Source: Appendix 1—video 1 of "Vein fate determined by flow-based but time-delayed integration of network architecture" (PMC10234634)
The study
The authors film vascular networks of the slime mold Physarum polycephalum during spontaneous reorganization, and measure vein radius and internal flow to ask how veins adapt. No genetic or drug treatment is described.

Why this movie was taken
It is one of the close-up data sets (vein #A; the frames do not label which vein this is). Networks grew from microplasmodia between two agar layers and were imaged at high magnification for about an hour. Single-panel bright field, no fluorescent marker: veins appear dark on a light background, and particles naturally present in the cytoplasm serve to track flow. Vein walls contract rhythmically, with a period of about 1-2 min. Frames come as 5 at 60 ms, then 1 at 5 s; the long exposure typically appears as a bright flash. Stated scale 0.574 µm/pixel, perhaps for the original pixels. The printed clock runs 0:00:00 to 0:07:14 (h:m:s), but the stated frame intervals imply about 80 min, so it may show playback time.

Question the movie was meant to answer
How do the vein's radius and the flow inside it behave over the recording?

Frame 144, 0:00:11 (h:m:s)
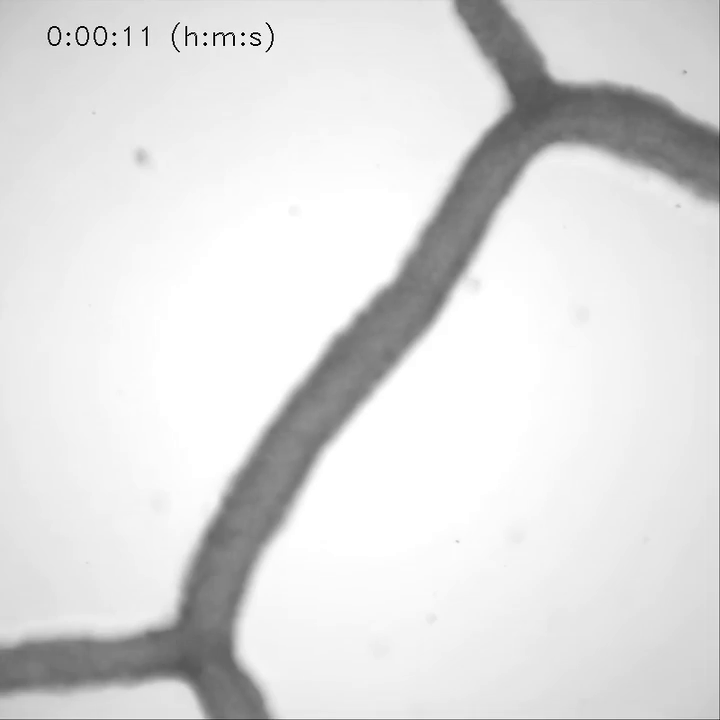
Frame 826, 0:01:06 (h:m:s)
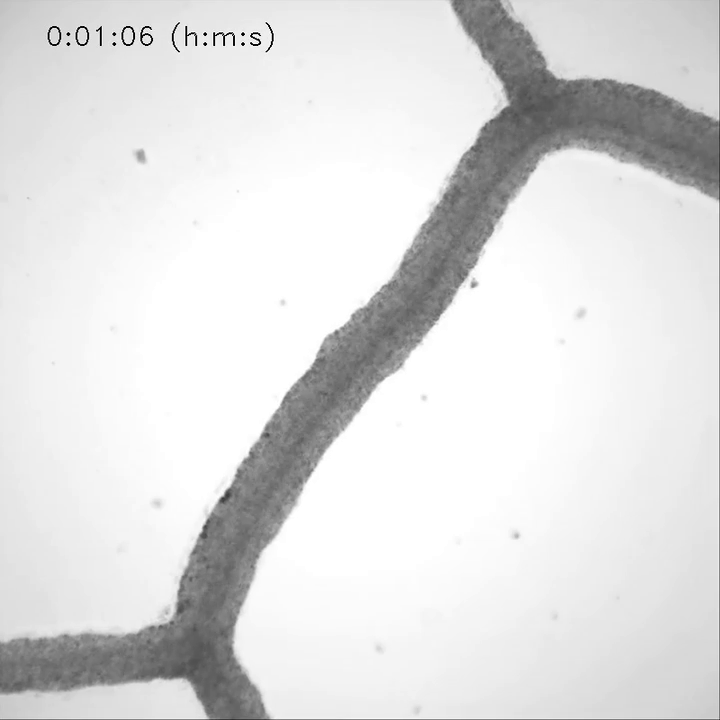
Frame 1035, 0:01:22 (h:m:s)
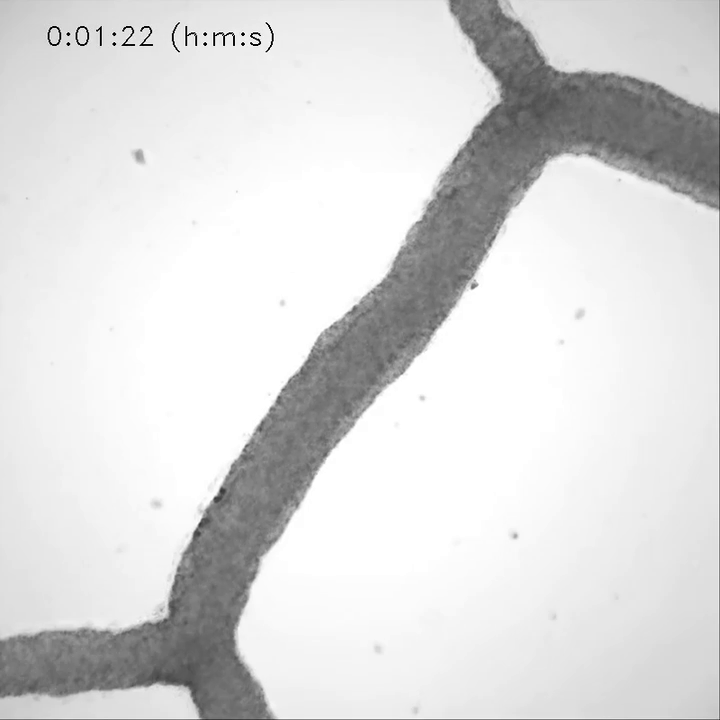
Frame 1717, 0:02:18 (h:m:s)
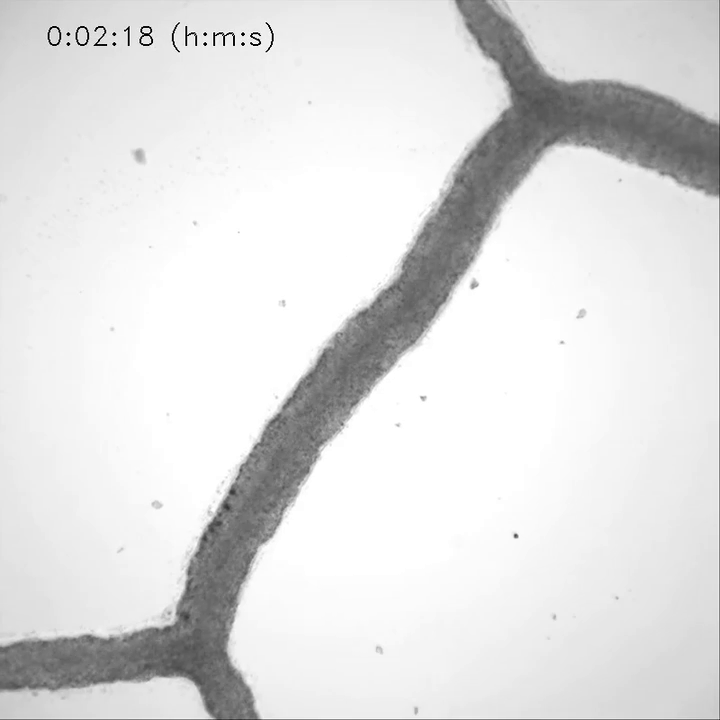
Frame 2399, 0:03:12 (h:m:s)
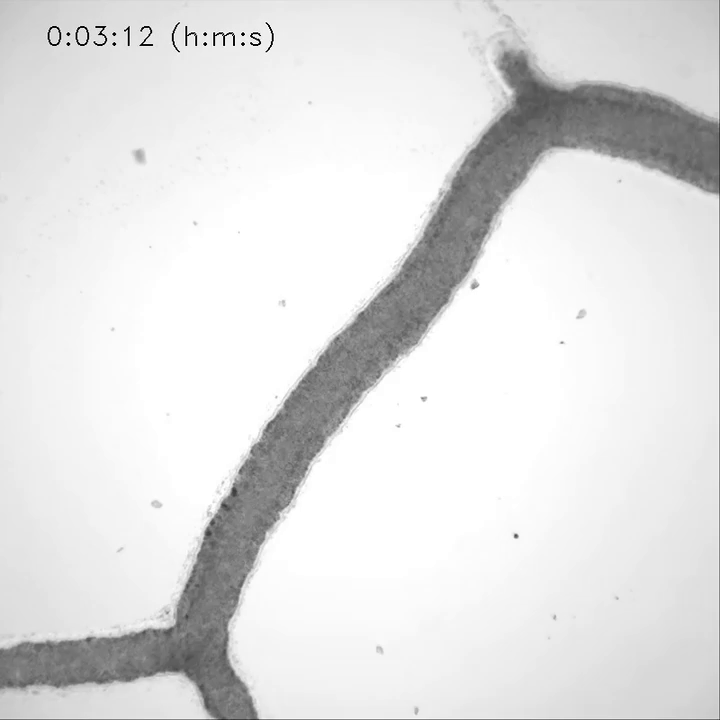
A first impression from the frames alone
Outer width and the apparent inner channel decouple: a broad vein carries only a thin dark core. In frames 1035-1087 the wide vein looks almost uniformly filled. In frame 1243 the outer width is still near its widest, but a thin dark line runs along the middle between thick, granular, lobed rims. By frame 1398 the core looks broad again. If the dark line is the endoplasmic channel, the conducting radius can shrink strongly while the outer margin stays put, for example by ectoplasm thickening or folding inward. Established knowledge: conductance and wall shear depend very steeply on inner radius, so a radius read from the outer edge could mislead on the question of the movie. Alternative: the line is a fold, a focal-plane effect, or a difference in pigment rather than the lumen.

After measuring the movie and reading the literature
Slime mold vein: flow fills only the core
In this slime mold vein only the middle part of the visible width is moving, and in 51 of 51 contractions measured that core narrowed together with the outer edge, so the thin dark line in one frame belongs to a contracted phase and is not a channel closing behind a fixed wall.

A slime mold vein is a tube of soft gel around flowing cytoplasm. The first reader saw a broad vein carrying only a thin dark line and suggested that the conducting channel can shrink while the outside stays put. Two tests that would settle this could not be run: velocities from the 60 ms bursts, because only every tenth frame was available, and optical sections.

The line is real. At frame 1241 it runs along the whole vein, about four times stronger than in the wide phases beside it. But the vein was not near its widest. Its outer width was 69 px, the bottom of a cycle swinging between about 70 and 81 px; the frames compared came from different phases. The line favours contraction but is intermittent: 26 of 51 minima against 4 of 51 maxima, and 3 of 6 against 0 of 7 in the queried window.

To find the channel I used texture: the rim looks the same 9 s later, flowing cytoplasm does not. The moving core is about 42 px wide in the wide phase and 29 px at frame 1241, between still rims of about 20 px. It narrowed together with the outer edge in 51 of 51 contractions, or 49 of 51 at the least favourable threshold. Its median change was 32% against 15% for the outer width. Absolute core width depends on the threshold. The line is narrower than the core, so it is not the whole channel. Why it is dark is untested; focus alone is unlikely at this frame, on a weak test.

A slower decoupling, with the rim thickening over many cycles, appears with one time lag and reverses with another. It stays undecided.

Both other movies opened show still rims and a moving core. In #K the core narrowed with the edge in 14-15 of 15 contractions. In the larger #B the count runs from 1 to 6 of 6 with threshold, so it does not support the claim. Neither shows the line favouring contraction. What is claimed therefore covers this vein and #K.

The source paper already plots the main point for #K: velocity falls to near zero beyond about 22 µm, while the radius given is about 50 µm. Shear rate uses the cube of one radius. If that is the outer radius, which I infer and did not test, absolute shear is understated; an effect on time trends is not shown. Gel tube and flowing core are known, and stated in opened papers. What is left is a counted, modest caution about measuring radius.

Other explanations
1. Inner channel decouples from a fixed outer margin within a cycle. Against: outer width falls from 80 to 69 px at the line frame; core and edge narrow together in 51/51 cycles. For: the core's fractional change is about twice the outer one (32% against 15%), so outer width understates it. Likelihood 0.05 in the reader's form.

2. Slow rim thickening, about frames 700 to 1400. For: with 9 s lag the core goes from 38 to 34 px while outer width goes from 68 to 75 px; pale rims look thicker. Against: with one-cycle lag at thresholds 0.66 and 0.72 the core widens (50 to 58, 54 to 65 px), at 0.60 it falls slightly (43 to 41 px). Centre correlation rises at frames 1400-1650 and 2600-3080, as slow flow would give. Undecided, about 0.4.

3. Focus change makes the line. For: the broad ridge measure jumps when the vein sharpens at frames 281-311 and 3101-3111 (0.26 to 0.135, width 41 to 14.5 px at the second), though outer width also changed by 16 px, so phase was not held. Against: debris contrast is about the same at 1231-1251 and does not follow line strength (r = 0.08). The debris measure spans only a few grey levels and is weak. Sole cause 0.15-0.2.

4. Fold in the wall. Against: gone within 10-20 frames, and in the region whose texture turns over. 0.05.

5. Streaking by fast flow. For: frame 1241 is unusually streaky (anisotropy 3.0 against about 1.7). Against: its burst-position class is not streakier (1.70 against 1.64 and 1.69). May contribute to how the line looks; untested.

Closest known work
Nearest: PMC10234634 (opened; source). Fig. 1A.ii shows flow confined to the core of #K. Same: moving core narrower than the vein. Left as new: the cycle-by-cycle count of core against outer width (51/51 here, 14-15/15 in #K, undecided in #B) and the intermittent dark line at contraction in one vein.

PMC10667701 (opened): outer part of the Physarum tube is harder gel, inner part softer sol, interconverting, citing Kamiya 1959. Same structure; no cycle-resolved widths in the passages read.

PMC6478327 (opened): flowing endoplasm through more stationary ectoplasm, compliant channels created by flow. Same structure, different morphotype (mesoplasmodia).

PMC13635908 (opened): circumferential actin constricts feeding tubes and its structures change little over one contraction cycle; widths not compared.

PMC11528663 (opened, keyword passages only): vein diameter and contraction by image analysis; no inner/outer comparison found.

The older Physarum literature, Kamiya included, was not readable here and may contain the same measurement.

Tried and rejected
Particle tracking in the 60 ms bursts: not possible, every 10th frame only. Annulus-area conservation: W²-L² in frames 1030-1400 is 4860 wide against 4124 narrow, so constant rim thickness fits better there; at threshold 0.72 the areas are closer (4218/3903) and the rim is 16.8/18.8 px, so this depends on threshold. Rim thickness is not constant in all other windows (27.7/26.5 px at 2600-3080, 24.9/27.4 px at 1400-1650). Broad-ridge width as channel width: follows the core only partly (r 0.67 here, 0.35 elsewhere) and jumps where the vein sharpens; replaced by a narrow-line measure. Burst-position class as cause of the line: rejected. Brightness flash: none, background within about 1 grey level in frames 951-1491. First straightening run failed on memory. Searches for optical coherence work on Physarum found nothing relevant.

